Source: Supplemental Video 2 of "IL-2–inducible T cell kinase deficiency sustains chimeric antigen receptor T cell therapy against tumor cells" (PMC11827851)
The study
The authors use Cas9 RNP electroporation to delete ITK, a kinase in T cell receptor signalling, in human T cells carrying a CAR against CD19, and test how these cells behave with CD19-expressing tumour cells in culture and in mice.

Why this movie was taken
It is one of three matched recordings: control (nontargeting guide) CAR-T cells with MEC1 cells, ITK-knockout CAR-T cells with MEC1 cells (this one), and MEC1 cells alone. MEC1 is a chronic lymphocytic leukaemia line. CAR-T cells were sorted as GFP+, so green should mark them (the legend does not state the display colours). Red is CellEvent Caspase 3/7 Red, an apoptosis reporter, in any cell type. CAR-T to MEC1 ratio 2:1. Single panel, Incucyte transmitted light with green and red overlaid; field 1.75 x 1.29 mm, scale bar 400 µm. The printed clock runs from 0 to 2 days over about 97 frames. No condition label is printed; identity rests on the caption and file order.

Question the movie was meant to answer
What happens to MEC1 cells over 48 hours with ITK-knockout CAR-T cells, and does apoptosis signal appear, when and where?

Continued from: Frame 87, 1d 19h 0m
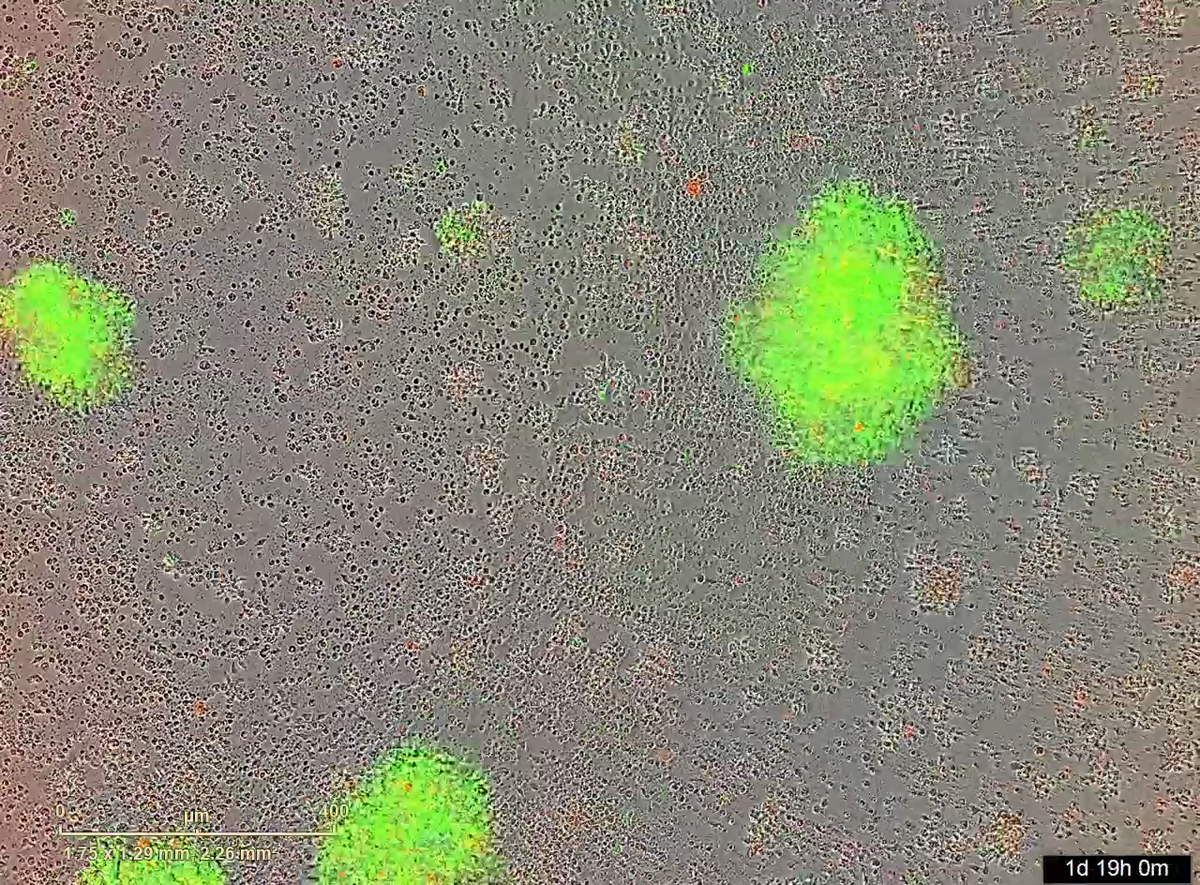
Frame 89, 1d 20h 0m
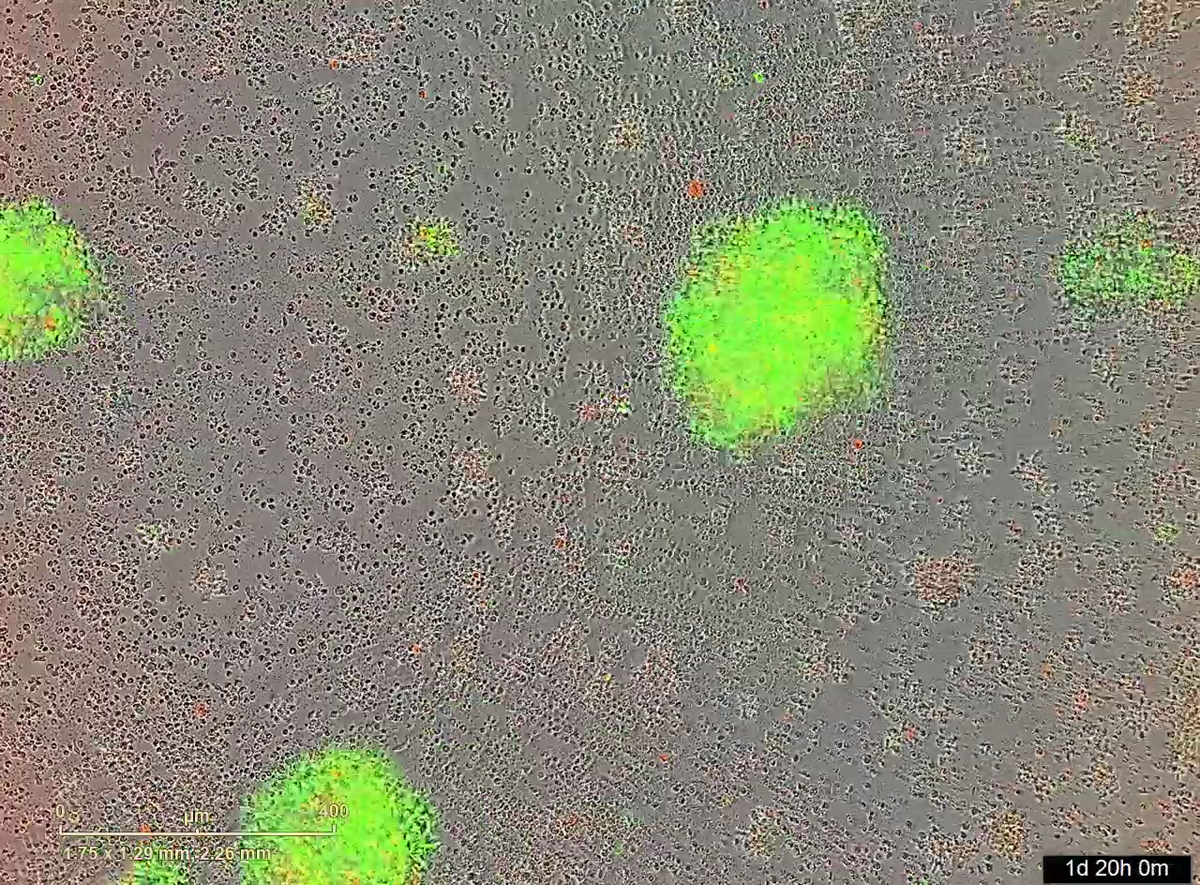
The CAR-T and MEC1 cells in the central aggregate keep remodelling, and a captured clump now travels with them. The GFP-poor, caspase 3/7-flecked clump stays on the mass's flank at 43.5 hours, and by 44 hours its old site is empty, confirming the probable capture. The mass turns triangular, then rounds to roughly 330 by 375 µm while moving about 100 µm, consistent with continued cell rearrangement.

A caspase-positive spot within the mass's lower outline barely shifts as the mass withdraws, and by 44 hours lies outside it. It was probably shed, or was already on the well floor. The earlier shed remnant also stays put.

Several aggregates and a small mixed clump drift the same way while settled cells hardly move, so shared fluid flow is more plausible here than earlier. The dim right-hand aggregate elongates, by loosening, tilting or joining others. Caspase signal stays low, and scattered positive cells have thinned to about 30 per mm², close to the level in MEC1 cells alone, so little new killing is visible between aggregates.

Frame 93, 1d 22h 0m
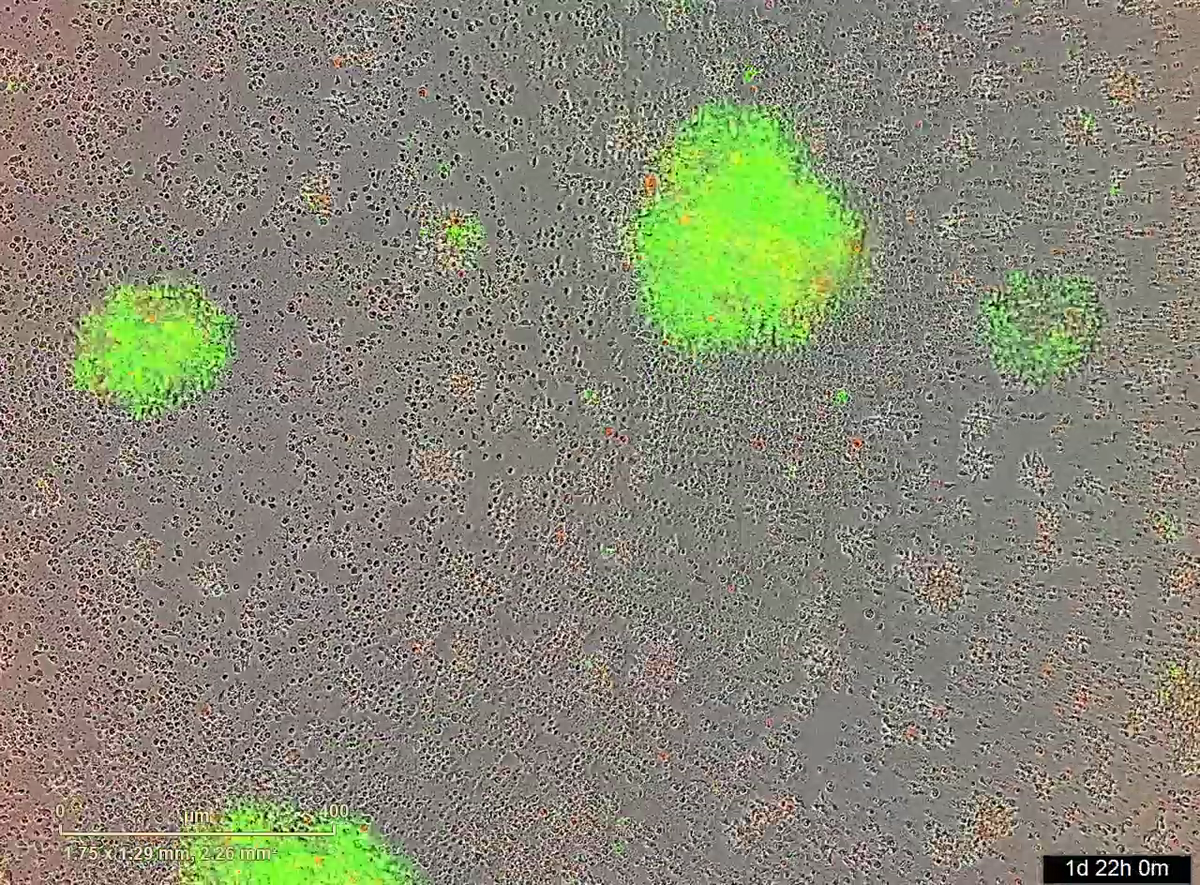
The central CAR-T and MEC1 aggregate probably recaptures the compact caspase 3/7-positive remnant it appeared to shed earlier, so shedding may be reversible. The remnant stays put until 44.5 hours, lies within the mass's rim by 45, and by 46 has shifted about 70 µm with that edge. A second positive spot on the well floor does not move. A caspase-rich patch inside the mass passes from its lower side toward its flank between 45 and 46 hours, fitting rotation or cell mixing better than a new wave of killing. The mass travels roughly 150 µm and becomes three-lobed, so it remains deformable.

The dim right-hand aggregate rounds up around a GFP-poor, caspase-flecked centre, arguing against lasting loosening earlier. The left-hand aggregate moves fully into view and stays cohesive, while the lower one probably leaves and returns. Their differing paths weaken the shared-flow explanation. Caspase signal stays low, and the cells between aggregates are mostly small and negative, which leaves MEC1 survival unresolved.

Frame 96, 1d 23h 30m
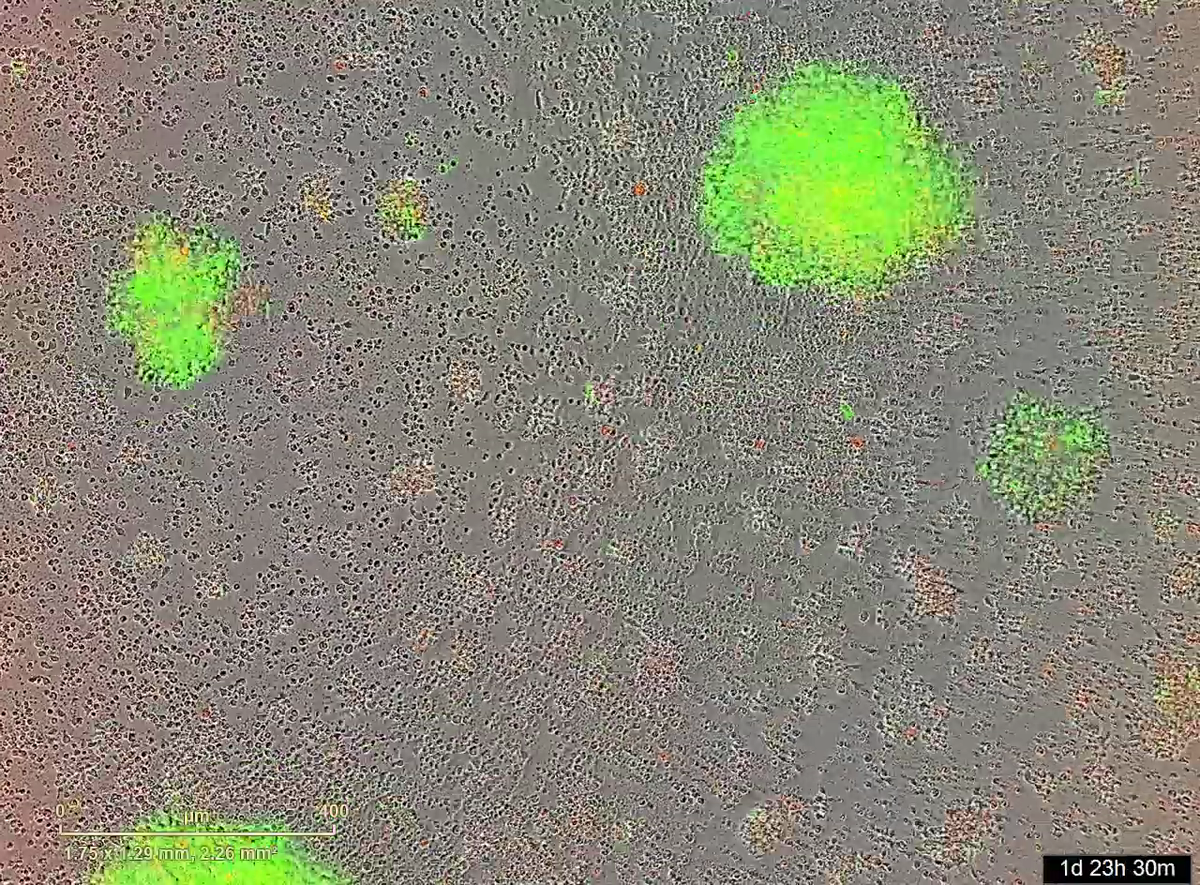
The central CAR-T and MEC1 aggregate leaves behind the caspase 3/7-positive remnant it had touched, so the recapture suggested earlier was at most a brief attachment. The remnant lies just outside the mass by 46.5 hours and then stays on the well floor while the mass drifts about 150 µm away. The mass also loses its three lobes and rounds to roughly 400 by 345 µm, again fitting slow cell rearrangement under adhesion.

The left-hand aggregate notches by 46.5 hours, then elongates. A GFP-poor, caspase-positive clump emerges on its flank by 47 hours and moves with it, probably dead cells being extruded but still attached. The dim right-hand aggregate travels about 190 µm, probably gathering small GFP-poor clumps that vanish along its path.

Approaching 48 hours, caspase signal is sparse and the cells between aggregates are mostly small and negative. Killing without ITK could have slowed, stalled or largely finished; with no MEC1 label, this field cannot tell which.

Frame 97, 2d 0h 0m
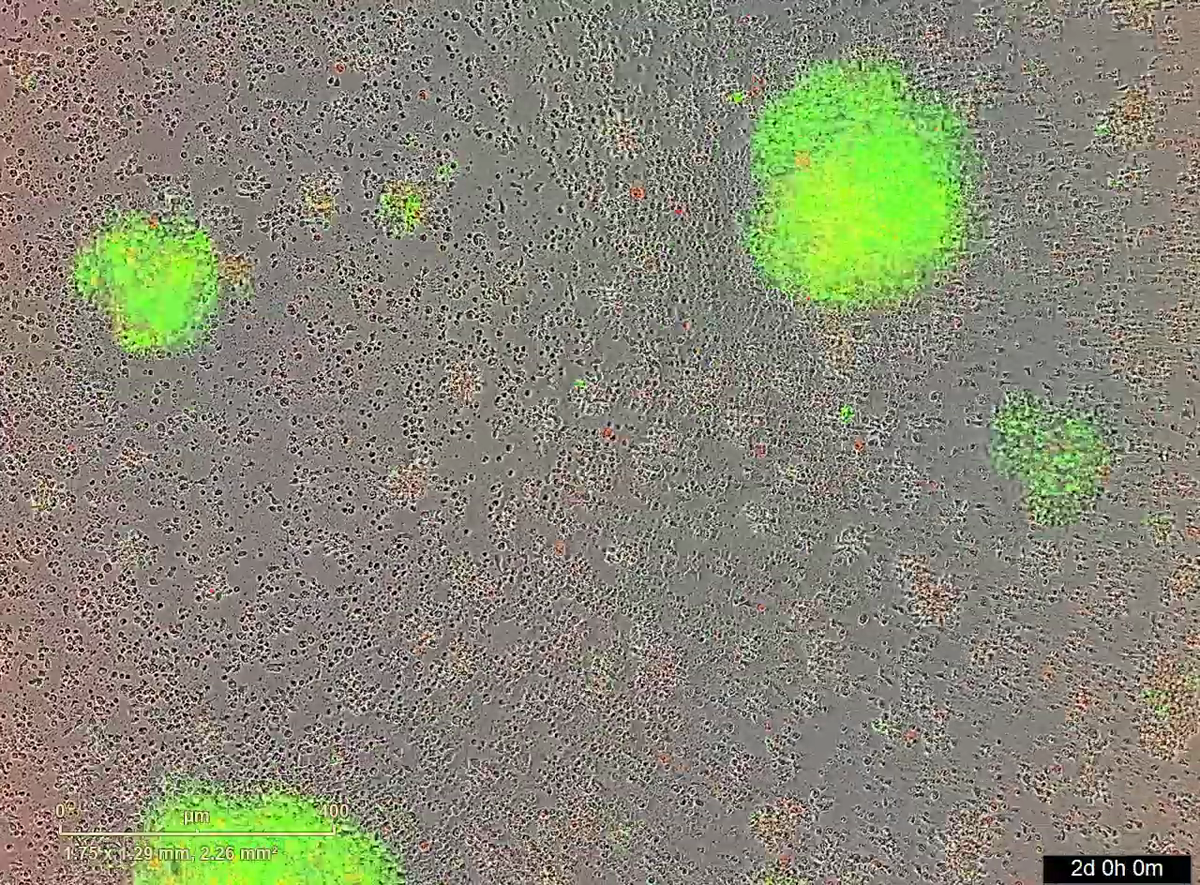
At 48 hours the CAR-T and MEC1 aggregates are still deforming and expelling probably dead cells. The central mass narrows from roughly 395 to 330 µm while growing slightly taller, by cell rearrangement or turning. A GFP-poor, caspase 3/7-flecked clump now protrudes below it; because the mass's lower edge has advanced rather than withdrawn there, extrusion fits better than uncovering. The left-hand aggregate rounds from its elongated shape, and its caspase-positive clump travels with it about 45 µm, confirming the two are attached. The dim right-hand aggregate becomes notched.

Over two days, CAR-T cells lacking ITK formed cohesive, fusing aggregates with MEC1 cells. Apoptosis built from about 6 to 7 hours, was highest at about 16 to 22, and fell to roughly a quarter of its maximum by 36. Large MEC1-sized cells nearly vanish from between aggregates, about 10 per mm² against 80 in MEC1 cells alone, so the abundant small negative cells are not evidence of survival. Control CAR-T cells follow much the same course, so clustering and the apoptotic wave do not need ITK. Killing of MEC1 cells is likely, but cells inside the aggregates remain unidentified.

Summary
The CAR on T cells lacking ITK binds CD19 on MEC1 cells and can signal through LCK and ZAP-70. Granules or death ligands can then activate caspases 3 and 7, which cleave the reporter. The two populations start scattered, with only a few caspase-positive cells. Small aggregates form by 1.5 hours and become GFP-rich clusters by 4 hours, as with control CAR-T cells, so losing ITK does not prevent clustering. MEC1 cells alone are still mostly dispersed then. Large MEC1-sized cells become rare between clusters by 10 hours. Caspase signal builds from about 6 to 7 hours, mainly in clusters and often at their rims, is highest at about 16 to 22 hours, and falls to roughly a quarter of its maximum by 36. Aggregates capture and shed GFP-poor, caspase-positive clumps, probably dead cells, so signal need not mark where killing occurred. Fusion continues throughout: three clusters join at 31.5 to 32 hours, and two large masses at 38.5 to 39. By 48 hours a few large GFP-rich aggregates remain among abundant small, mostly caspase-negative cells.

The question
Apoptosis signal does appear: slight at 0 hours, flecking clusters by 4, building from 6 to 7, strongest near 20, then fading to sparse patches by 36 to 48. It lies mainly in or beside aggregates; scattered positive cells reach about 90 per mm² near 25 to 28 hours and fall to about 30. The fall outside aggregates cannot be GFP masking. It probably reflects fewer new deaths plus breakup or capture of old dead cells. MEC1 cells alone show no such wave: their scattered signal climbs slowly to about 30 per mm². Isolated bodies over 12 µm fall from about 180 to 10 per mm² in co-culture and stay near 80 in MEC1 cells alone, so most MEC1 cells were taken into aggregates or died and shrank. Killing is therefore likely, but without a MEC1 label, complete clearance is unproven and some dying cells may be CAR-T cells. Control CAR-T cells give a similar wave, peaking at 16 to 20 hours, so in these single fields ITK loss does not visibly abolish or delay it. Other work differs: ITK-deficient mouse killer T cells degranulated and killed poorly (PMC7524833), whereas ITK knockdown increased killing by CD19 CAR-T cells (PMC13039719).

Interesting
1. Aggregates join within about an hour but reshape over hours, like a soft, cohesive tissue. Control CAR-T cells do the same, and MEC1 cells alone also clump, but later, from about 7 to 10 hours. T cells therefore probably speed gathering, with MEC1 self-adhesion contributing later; fairly confident of the behaviour, less of the cause. Block LFA-1 or ICAM-1, inhibit actomyosin, and image T cells alone.

2. Caspase signal falls after about 22 hours although dead cells normally keep cleaved reporter, and GFP-poor, caspase-positive clumps are captured (27 and 34 hours) or left behind (42.5 hours). Targets may be running out, with old dead cells lysing or being sorted outward; moderately confident. Label MEC1 cells separately, add a membrane-permeability dye, track them in confocal stacks, and re-add fresh MEC1 cells at 36 hours to test whether CAR-T cells can still kill.

3. GFP becomes much more prominent than at 0 hours, in control CAR-T cells as well, and small unlabelled bodies between aggregates roughly double. CAR-T cells may be expanding or raising expression, but crowding and stacking could explain the GFP, and cell remains the small bodies; low confidence. Dissociate the wells, then use flow cytometry with counting beads, a viability dye, CD19, CD3 and a division dye, for both genotypes and for CAR-T cells without targets.

